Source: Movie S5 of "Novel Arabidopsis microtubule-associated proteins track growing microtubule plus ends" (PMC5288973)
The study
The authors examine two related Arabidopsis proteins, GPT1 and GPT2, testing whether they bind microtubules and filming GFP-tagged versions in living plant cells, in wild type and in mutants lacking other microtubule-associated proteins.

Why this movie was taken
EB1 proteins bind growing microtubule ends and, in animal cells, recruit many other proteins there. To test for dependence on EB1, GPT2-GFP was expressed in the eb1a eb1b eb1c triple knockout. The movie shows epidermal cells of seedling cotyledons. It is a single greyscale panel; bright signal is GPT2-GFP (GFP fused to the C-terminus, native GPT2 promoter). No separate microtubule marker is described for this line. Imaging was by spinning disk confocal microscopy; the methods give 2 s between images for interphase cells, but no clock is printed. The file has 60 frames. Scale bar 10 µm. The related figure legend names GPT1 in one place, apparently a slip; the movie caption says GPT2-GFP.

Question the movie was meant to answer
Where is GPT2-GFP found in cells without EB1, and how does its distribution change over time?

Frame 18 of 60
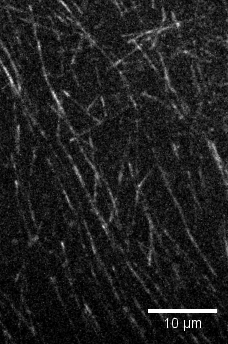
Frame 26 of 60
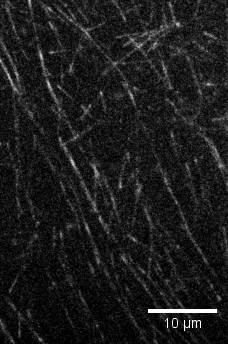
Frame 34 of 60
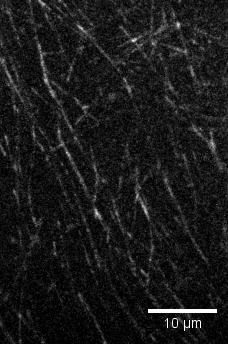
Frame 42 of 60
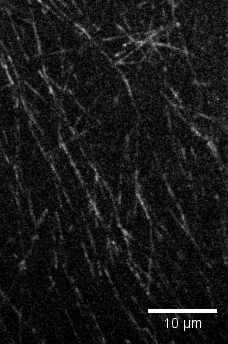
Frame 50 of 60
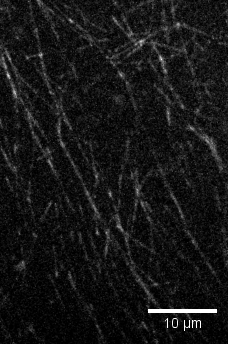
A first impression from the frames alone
A few crossing filaments turn into a multi-armed star with outward-moving GPT2-bright ends. Seen: at the start this place holds little more than one oblique filament and a few neighbours. From about frames 17-26 several short filaments appear side by side and across it. By frames 33-53 arms radiate in several directions from a bright centre, and some bright ends move outward. It weakens around frame 58 and partly recovers. Known: Arabidopsis cortical microtubules usually nucleate singly, by branching or parallel nucleation from an existing microtubule. Inference: repeated nucleation along one mother microtubule, or from a compact focus, would build such a star within 2 min. Chance crossings of incoming filaments are the main alternative.

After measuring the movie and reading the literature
Microtubule star is partly crossing and passing filaments
In one plant cell lacking EB1, a tangle of microtubules turned into a bright star within about two minutes; of seven arms that could be traced, three came in from outside or passed through, one grew along an older filament, and at most three may have started there, so one hub did not make them all.

Cortical microtubules in plant cells have no centrosome; new ones usually start from the side of an existing microtubule. In one EB1-less cell the first reader saw a few crossing filaments become a star and proposed repeated nucleation from one mother filament or focus. That mechanism cannot be tested here: neither tubulin nor gamma-tubulin is labelled, and there is one star in one cell.

The star itself is real. The field is stable and no frames repeat. After bleaching correction the centre brightens from about 1 to 3.7 SD, which 0 of 1178 other places match. Arm peaks rise from three to six, but about 10% of other places have as many as the star in frames 31-50, and three arm directions were there from the start.

The arms have mixed origins. I fitted moving fronts on kymographs. Of seven resolved arms, three come from outside: the north-west arm is the far end of a filament that entered from the south-south-east and passed the centre around frame 20, and the north and north-north-west arms grow inward. The western arm is already running along the oblique filament in frame 2. Two west-south-west arms and a slow southern one may start inside, at different places and times, although one west-south-west front may trace back along the old filament. Three further lines were unresolved. So "most arms enter from outside" is not shown, and neither is a common origin.

Some results count against an ordinary crossing. The brightening is the strongest in this movie and exceeds anything the same search found in the wild-type GPT2 movie (2.82 against 1.67 or 1.79). I did not simulate random crossings. The outward-motion test found no excess, but its synthetic control shows it is weak.

Assembly of a star was not seen in the other movies. The spr1 movie, with EB1 present, has a similar cluster, but it is already there in frame 1 and then splays out; the automated search did not pick it out. One such case only hints that EB1 loss is not required.

The paper uses this movie for tip tracking, and its figure shows one early frame. Branching and parallel nucleation are already measured in Arabidopsis (PMC4203123), daughter ends are known to be held at nucleation sites, and several tips can emerge from local sites at cell edges.

I conclude: a confirmed event, most likely a composite crossing cluster, perhaps with some shallow-angle nucleation on its western side. A nucleation marker and counts against simulated crossings would decide.

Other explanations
Repeated branching/parallel nucleation along one mother filament as main builder (about 24%). For: 4 of 7 arms compatible, shallow WSW fan, successive fronts, unmatched brightening; branching is normally the main mode (65%, PMC4203123). Against: 3 of 7 arms arrive or pass through; origins are hidden in the overlap. It may still explain the western half.
One compact nucleating focus (about 4%). For: bright centre, several outward arms. Against: staggered origins, inward tips, no outward bias: score -0.03 at the centre, 0.04-0.12 at points 5-14 px to the right and above or level, null 0.00 +/- 0.09. This test is weak: eight added synthetic arms raised the score by a mean 0.135, minimum 0.037.
Focus, drift, bleaching or splicing artefact (about 2%): fixed spot, drift <=0.2 px, no repeats.
EB1 loss as cause: untested.

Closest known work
Nearest opened: PMC4203123 (passages): Arabidopsis nucleations are about 65% branching, 30% parallel, 4% de novo, mean branch angle about 40 degrees; same elements, but scored as single events. Left as new: one star assembled within about 2 min, described with GPT2-GFP and without EB1.
PMC8211667 (passages): Msd1-Wdr8 stabilises daughter minus ends at nucleation sites until katanin cuts; no star in passages read. PMC3212562 (passages): EB1b-GFP spots emerge from distinct sites at young cell edges; local multi-tip emergence, but at edges, with nucleation-complex markers. PMC6124560 (passages): less bundling and a more disordered array in eb1a eb1b, and a suggestion that EB1 may favour shallow-angle nucleation; no stars in passages read. PMC12425394 (passages): says the local nucleation rate saturates with density, which argues against runaway clusters.
Seen only as references, not opened: Wasteneys and Williamson 1989, branching clusters in Nitella; Chan 2003, mobile nucleation sites.

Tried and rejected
Outward-bias score against 1178 places: no excess, but weak by the synthetic control. Arm counting: star not exceptional, 10-11% of places match. Automated star finder in the wild-type and spr1 GPT2 movies: arm counts up to 8 everywhere; it did not list the spr1 cluster I saw by eye among its top hits, so that resemblance is visual only. Its top spr1 green hit (30,210; gain 3.85, above this star's 2.82) coincides with a blurry green blob. Rejected: NW arm born at the centre; single focus as main cause. Not run: simulated random crossings.

